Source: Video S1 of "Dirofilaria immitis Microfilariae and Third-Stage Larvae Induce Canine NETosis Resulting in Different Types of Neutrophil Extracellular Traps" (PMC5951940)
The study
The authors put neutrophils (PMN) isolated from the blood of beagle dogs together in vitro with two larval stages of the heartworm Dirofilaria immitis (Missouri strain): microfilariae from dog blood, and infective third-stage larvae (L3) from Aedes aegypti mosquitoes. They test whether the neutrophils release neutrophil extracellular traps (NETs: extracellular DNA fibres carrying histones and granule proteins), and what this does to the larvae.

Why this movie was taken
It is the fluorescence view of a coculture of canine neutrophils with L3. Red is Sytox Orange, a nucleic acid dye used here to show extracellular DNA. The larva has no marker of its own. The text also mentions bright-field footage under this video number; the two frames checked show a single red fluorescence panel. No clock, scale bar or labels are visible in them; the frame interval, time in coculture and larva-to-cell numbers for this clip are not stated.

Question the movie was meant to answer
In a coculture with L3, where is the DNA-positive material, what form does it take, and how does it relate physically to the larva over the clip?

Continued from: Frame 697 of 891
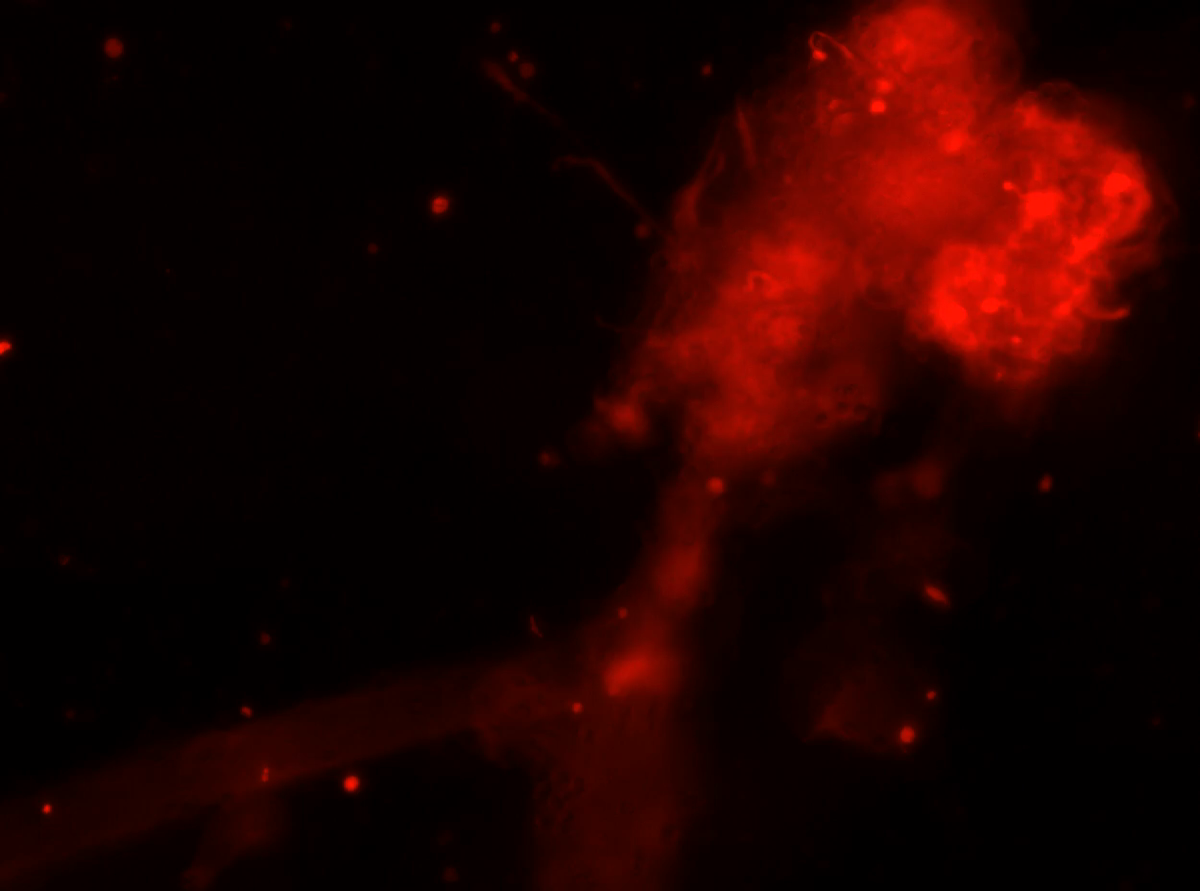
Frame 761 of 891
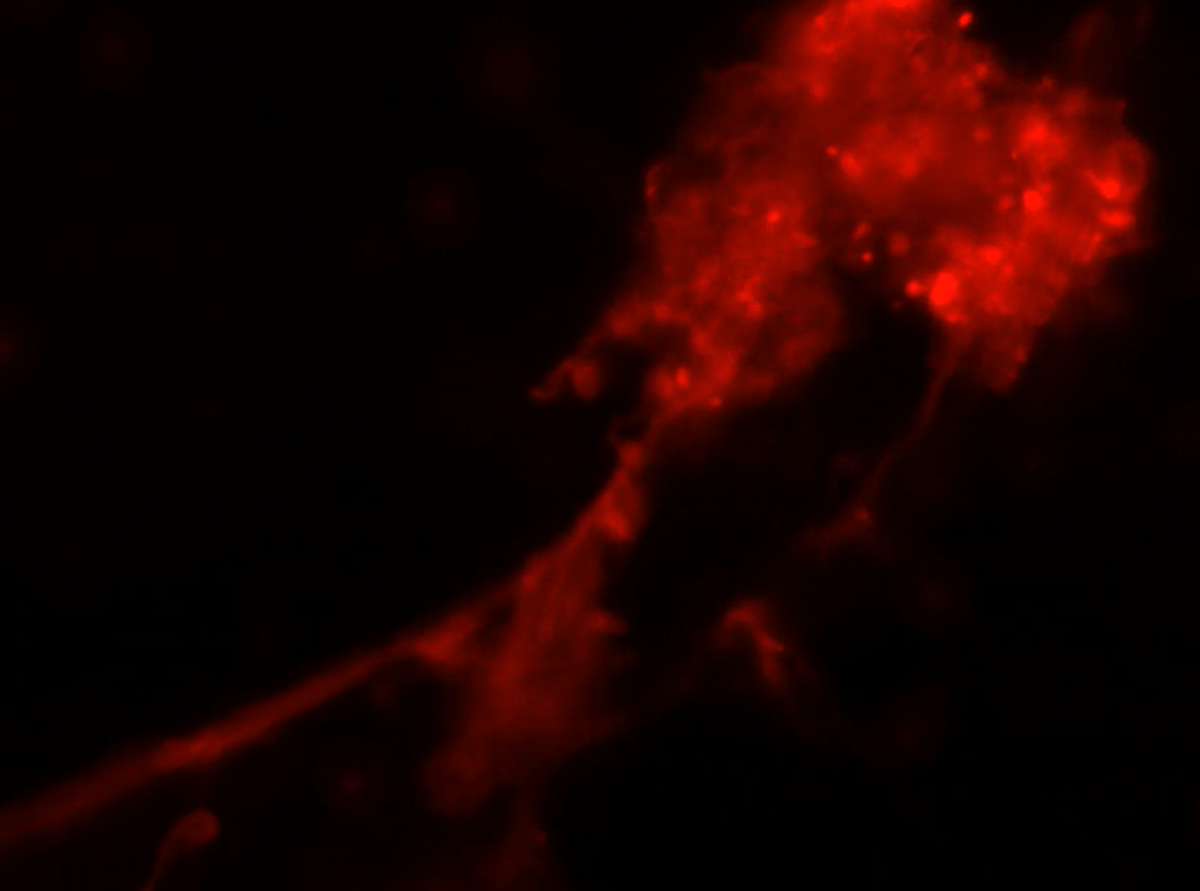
The DNA-rich mass loads slowly, then yields quickly, and the late pull runs through the whole network. The outer lobe first creeps outward and spreads, narrowing the notch; then the mass jerks inward, away from the lower clump, and the notch reopens with small nuclei at its margin. The cord straightens, its veil lifts and fans into aligned strands, and the lower hanging clump swings toward the cord. An unseen L3 re-bending could drive this, although recoil or flow could contribute.

Focus returns to the tangle's depth, so settled nuclei blur in place. The hanging strand now runs clearly from the outer lobe's lower edge toward the lower clump, with a faint oblique link from there to the veil, so DNA probably bridges these parts.

In focus, the cord is only about two nuclei wide and splits into struts, thinner than I would expect for an L3 body. That favours stretched chromatin over a DNA-coated worm. Nothing clearly tears, and the sharper strands need not be new NETs.

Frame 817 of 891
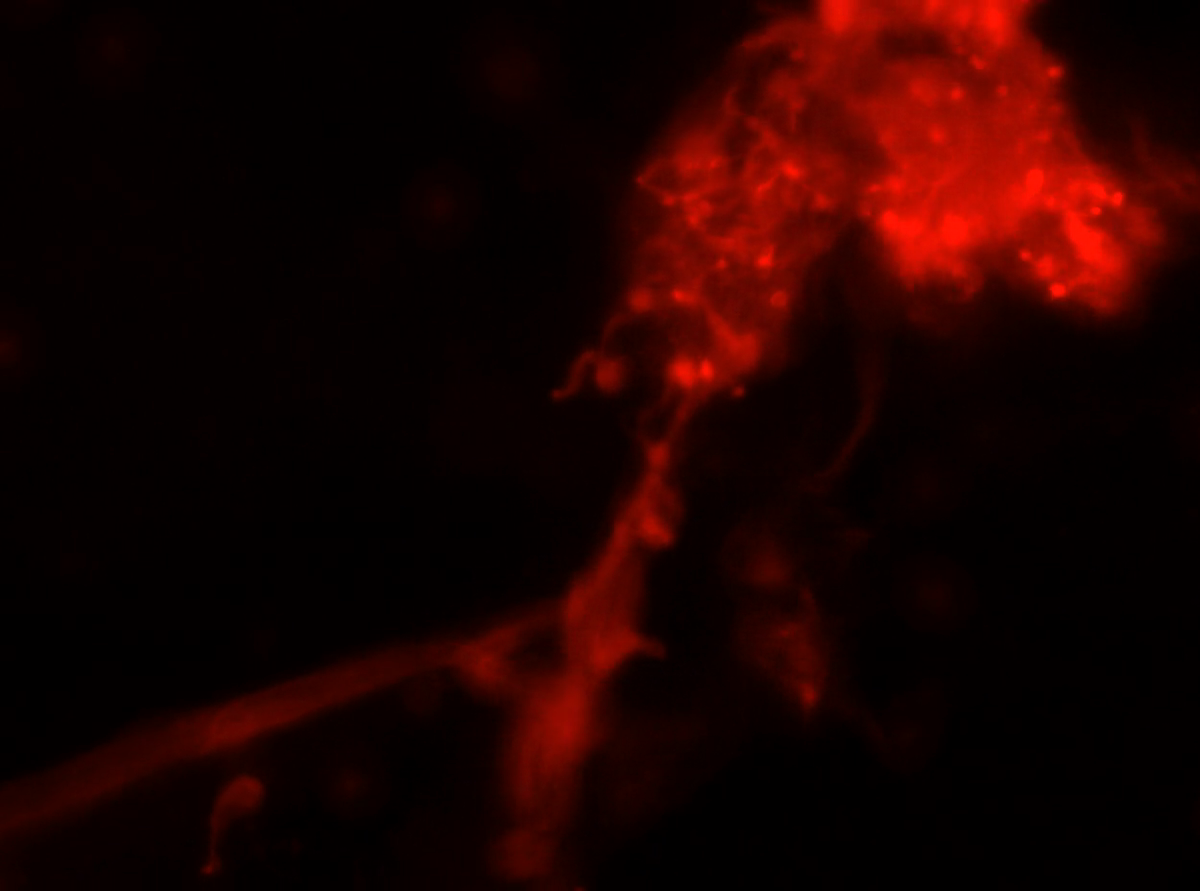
The outer lobe of the DNA-rich mass rolls in two quick strokes, and the strain passes into the cord and its veil. The lobe first creeps downward; then, in one step near frame 787, it flips so that its brightest cluster forms a band along the lower margin and the top of the hanging strand is pulled straight. Late on, a second stroke swings the lobe's tip away from the core. An unseen L3 turning within or beside the lobe would fit, although elastic recoil could produce part of it.

The veil first hazes and spreads, then gathers into a dense column as the cord's junction is drawn outward, leaving a small window between cord and veil. Chromatin bundling under a pull along the veil, or several layers overlapping, could explain the column. The hanging strand bows, straightens and bows again without clearly breaking.

Curled, meshed filaments sharpen across the core, but the outer lobe blurs as they do, so they are weak evidence for new NET release. The hooked body again moves with the tangle, but its visible tail points away from the cord, so my direct tether there is unproven.

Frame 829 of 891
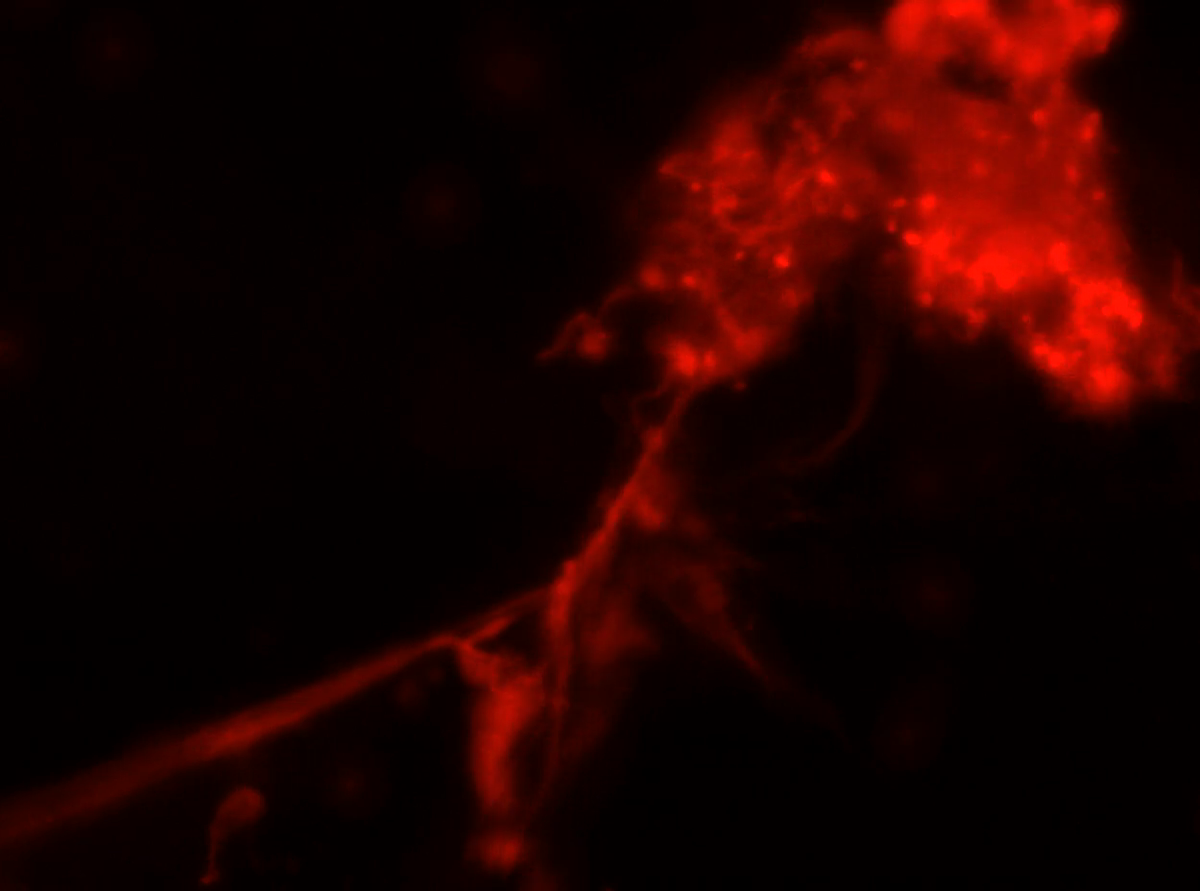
The outer lobe of the DNA-rich mass swings slowly away from the upper lobe, and then the whole network shifts faster, upper lobe and cord moving apart. The lobe's dark hollow is obscured early as its bright cluster turns and drops. Late on, the upper lobe slides back into view, while the inner core's nuclei move much less, so the mass shears again. An unseen L3 flexing inside or beside the outer part would explain this, though recoil or flow could contribute to the late phase.

As the cord comes into focus, its veil resolves into a clumped column and a separate thin strand. These then swing away from the mass, and the window beside the cord widens. The dense column was therefore at least partly overlapping, blurred layers. The lower clump is drawn toward the veil and fans into aligned strands, while the hanging strand curves the same way, supporting a DNA bridge. Nothing clearly breaks, and no fresh NET release is evident.

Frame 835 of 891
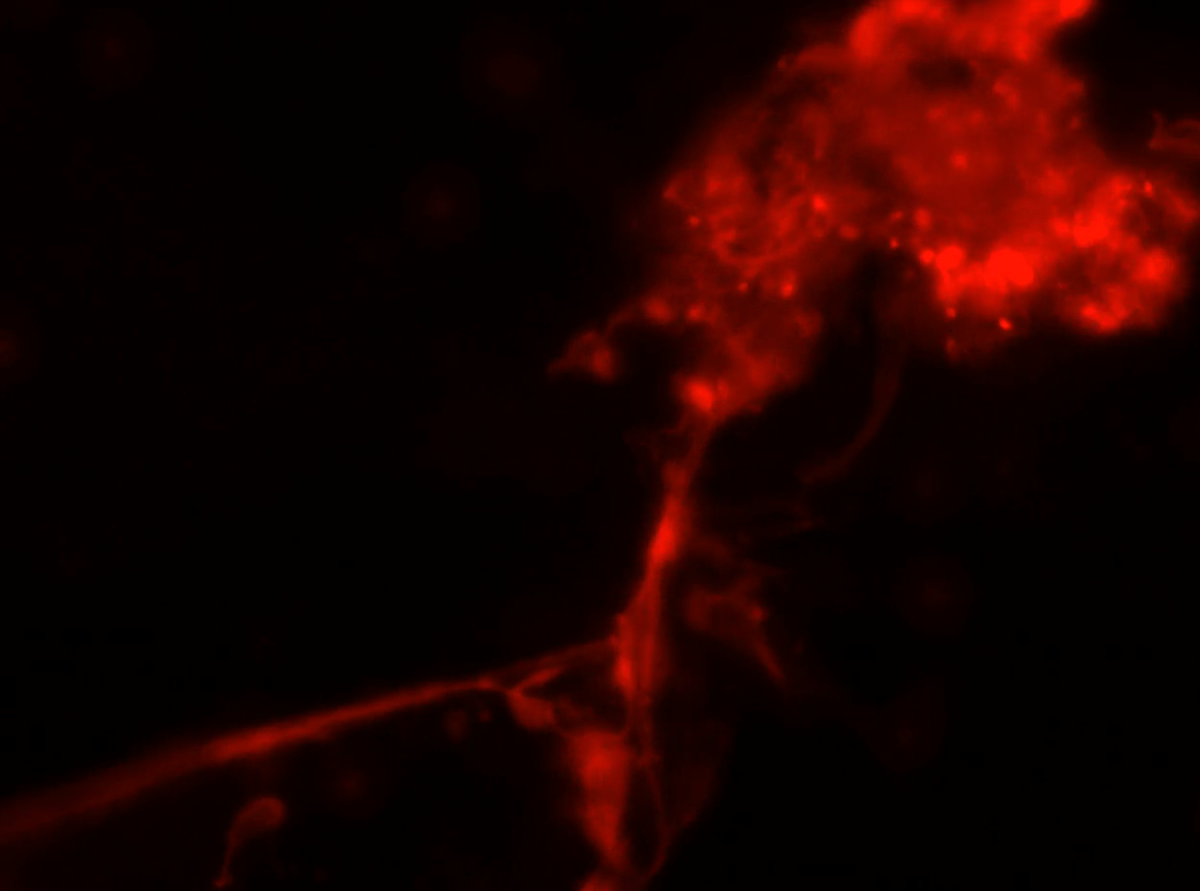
The outer lobe of the DNA-rich mass now pivots around its brightest cluster, and the pull reaches the cord only later. The lobe's tip rises toward the upper lobe, slowly at first and then faster, while the cluster hardly moves. A ragged DNA-positive strand just outside the tip swings the same way and farther, as something on the outside of a turning body would, so it is probably attached. An unseen L3 bending within or beside this lobe fits such a hinge-like turn, though elastic recoil or flow could help.

The cord and veil stay almost still early, then shift quickly toward the side of the mass. Their junction drops, and the cord's upper segment steepens and brightens, probably as strands converge or overlap. The veil's lower end is carried out of view. The lower clump folds into a compact, angular form, its fanned strands slackening or leaving focus. The hooked body follows slightly, but settled cells stay fixed. Nothing clearly breaks, and no new NET release is evident.

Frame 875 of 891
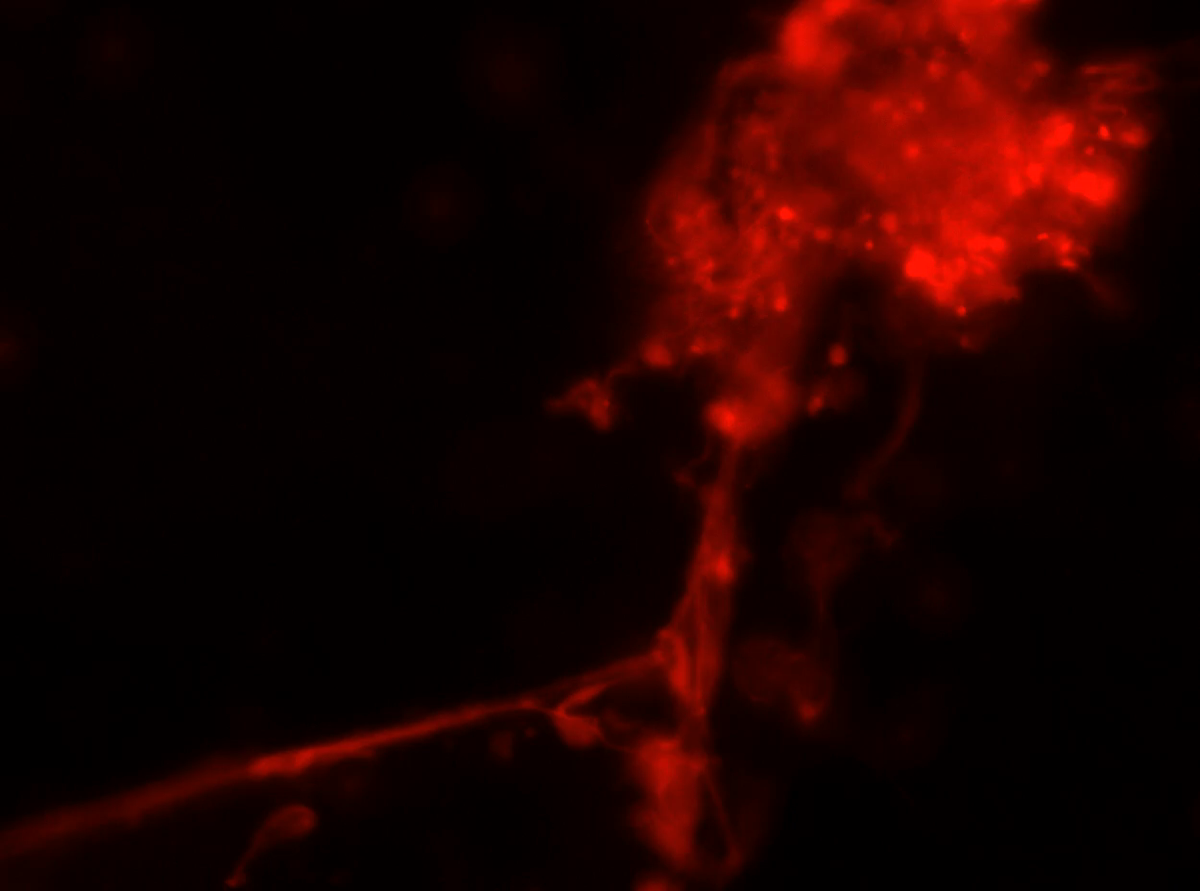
The DNA-rich network goes through two similar strokes, their folds about 20 frames apart, which points to a repeated driver more than to a single elastic recoil. The outer lobe first extends, then quickly folds up against the core, its brightest cluster tilting steeply. As it folds, the upper lobe moves inward and the cord's junction with its veil swings the opposite way. The cord returns while the lobe is still partly folded; the lobe then re-extends, and the whole pattern repeats. An unseen L3 flexing rhythmically would fit, though pulsing local flow could do the same.

The lower clump fans into straight strands whenever the junction swings back away from it, and folds into a curved body when the junction approaches. This reversible change suggests a stretchable DNA link under load, so the earlier folding was probably slackening rather than only lost focus. The hanging strand's top follows the outer lobe, and the ragged outer strand reappears beside its tip, supporting both attachments. Settled cells stay fixed, and nothing clearly breaks.

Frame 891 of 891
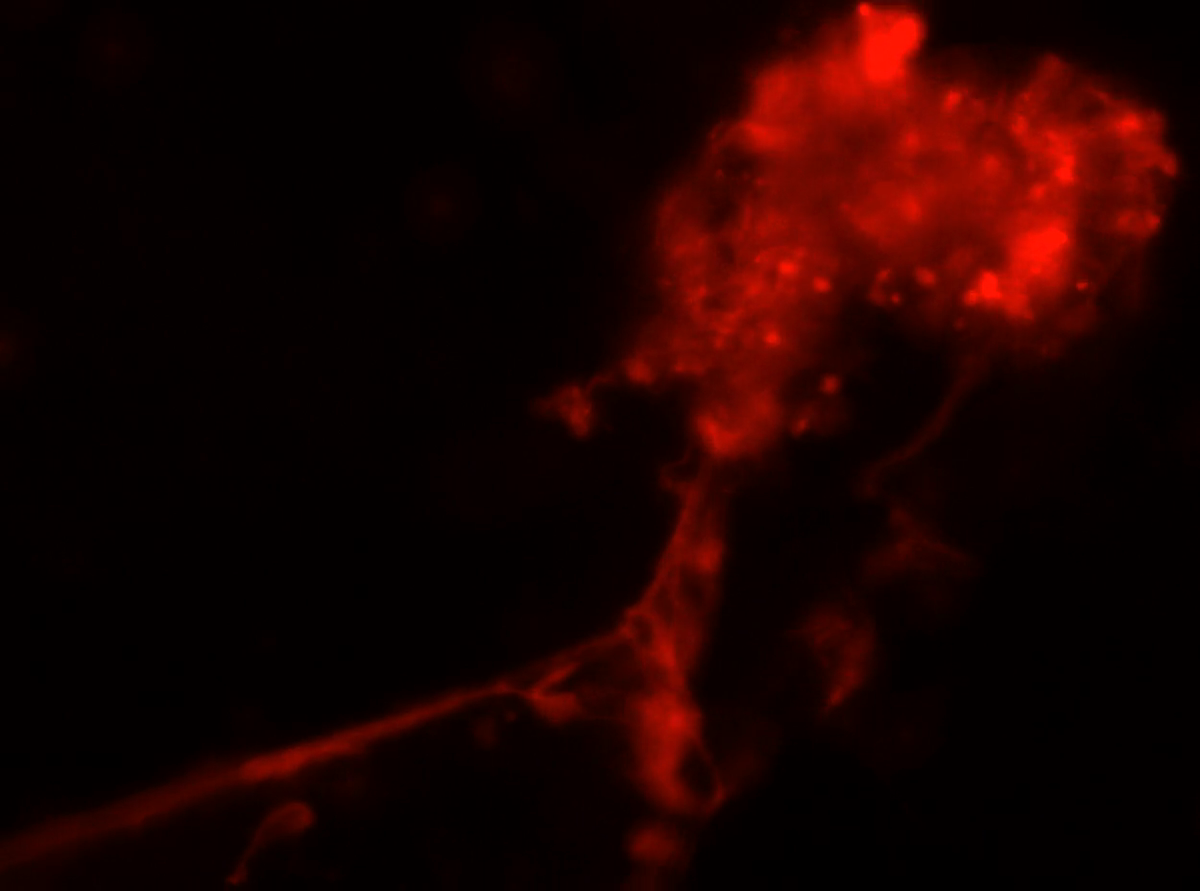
The DNA-rich network repeats its two-ended squeeze, but this time the outer lobe unfurls first. The lobe moves away from the core, then quickly turns: its brightest cluster tilts into an oblique band, and a paler, meshed rim opens outside it. Only late does the upper lobe drop fully into view while the cord's junction and veil swing away and rise together. An unseen L3 flexing would fit, although pulsing flow or recoil could contribute.

The hanging strand's top follows the lobe while its lower part barely moves, so the strand slants and stretches, supporting a real attachment. The lower clump becomes streaked as the junction withdraws, as before. The hooked body barely moves, but neither does the stretch of cord above it, so this says little about a tether.

Across the clip, the DNA stays one cohesive, deformable mass with strands, without clear detachment or newly spilled nuclei or strands. A faint, even haze far from the tangle has slowly built up, so a leak of soluble DNA cannot be excluded, although a camera or focus effect would look alike. Capture of a live larva remains plausible, but the worm is never visible and the dye cannot prove NETs.

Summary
Sytox Orange marks DNA exposed by dead or leaky neutrophils, probably including expelled chromatin; living neutrophils and the L3 stay dark. At frame 1, one cohesive mass of hazy chromatin and compact nuclei already dominates, with a slack, arched cord carrying veils. By frame 93 the cord has swung about 13 nuclear widths down and back while settled cells stay fixed, so stage drift cannot explain the motion. Abrupt pulls and returns follow (frames 245–371): the cord whips, the upper lobe is hauled outward and slides back, and sheets align into strands. In frames 445–521 the upper lobe drops before the cord's far end rises, and the two ends are released at different times. The hanging strand, patchy at 307 and 483, looks nearly continuous at 521, so its breaks were mostly defocus. A round, rimmed hollow stays in the outer lobe from about 615 to 687. In frames 697–835 that lobe rolls and pivots, and in 836–875 two similar strokes, folding about 20 frames apart, suggest a repeated driver. At 891 the network is reshaped but still joined. An unseen, flexing L3 probably drives this, although local flow and elastic recoil could contribute. I saw no clear tearing and no new strands or nuclei being released, but a faint background haze rose slowly, so a leak of soluble DNA is not excluded.

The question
Partly answered. The DNA-positive material lies mainly in one large, multi-lobed aggregate, with a long cord, veils, a hanging strand and a few separate cells (frames 1, 279, 521, 761, 891). It takes the form of compact nuclei embedded in hazy, stringy, decondensed chromatin. Bovine neutrophils given Haemonchus L3 also form aggregated and spread DNA traps, there confirmed by histone, elastase and myeloperoxidase staining [PMC4661960]. The physical relation to the heartworm larva is only inferred here: abrupt, repeated, uneven deformation (frames 265–307, 687, 836–891) suggests a live L3 held within or beside the mass, but no frame shows the worm, its surface or contact with DNA. An L3 about 1 mm long [PMC5319011] would probably be longer than this field, so part of the driver may lie outside it. In another clip of the study, in bright field after 72 h, an L3 is held at mid-body in a dense clump while its ends keep sweeping, which makes such a driver plausible. This movie alone cannot prove entrapment, or distinguish NETs from necrotic DNA. Formation of the aggregate preceded the clip.

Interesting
1. The DNA network bears repeated load and partly recovers. Strands align and later relax, the thread between veil and hanging strand survives the jerks, and no clear break appears (frames 93–371, 836–891). This could let it hold a strong, moving target. I am confident of the deformability, less so of its DNA basis. DNase during imaging, or calibrated pulling with and without DNase, would test it.

2. The outer lobe repeatedly turns and folds about a bright cluster, often with a reopening hollow (frames 205, 627, 835–875). From 627 to 687 the hollow is nearly round and about four nuclear widths across, close to an L3 body if nuclei are about 7 µm; the cord, one to two nuclei wide in focus, is too thin for one. The lobe could be where the worm bends or is anchored. Confidence is low, because folds or pulsing flow could look similar and there is no scale bar. Simultaneous bright-field imaging, a labelled larva and killed-larva controls would decide.

3. Compact nuclei persist among spread chromatin throughout, and small dark round spots appear in the DNA haze (frames 591–603, 697). Only some neutrophils may have expelled DNA, with others dying differently or being caught alive. The mixture is clear, the living cells a guess. Citrullinated histone and elastase staining, plus a live-cell dye, would test this.

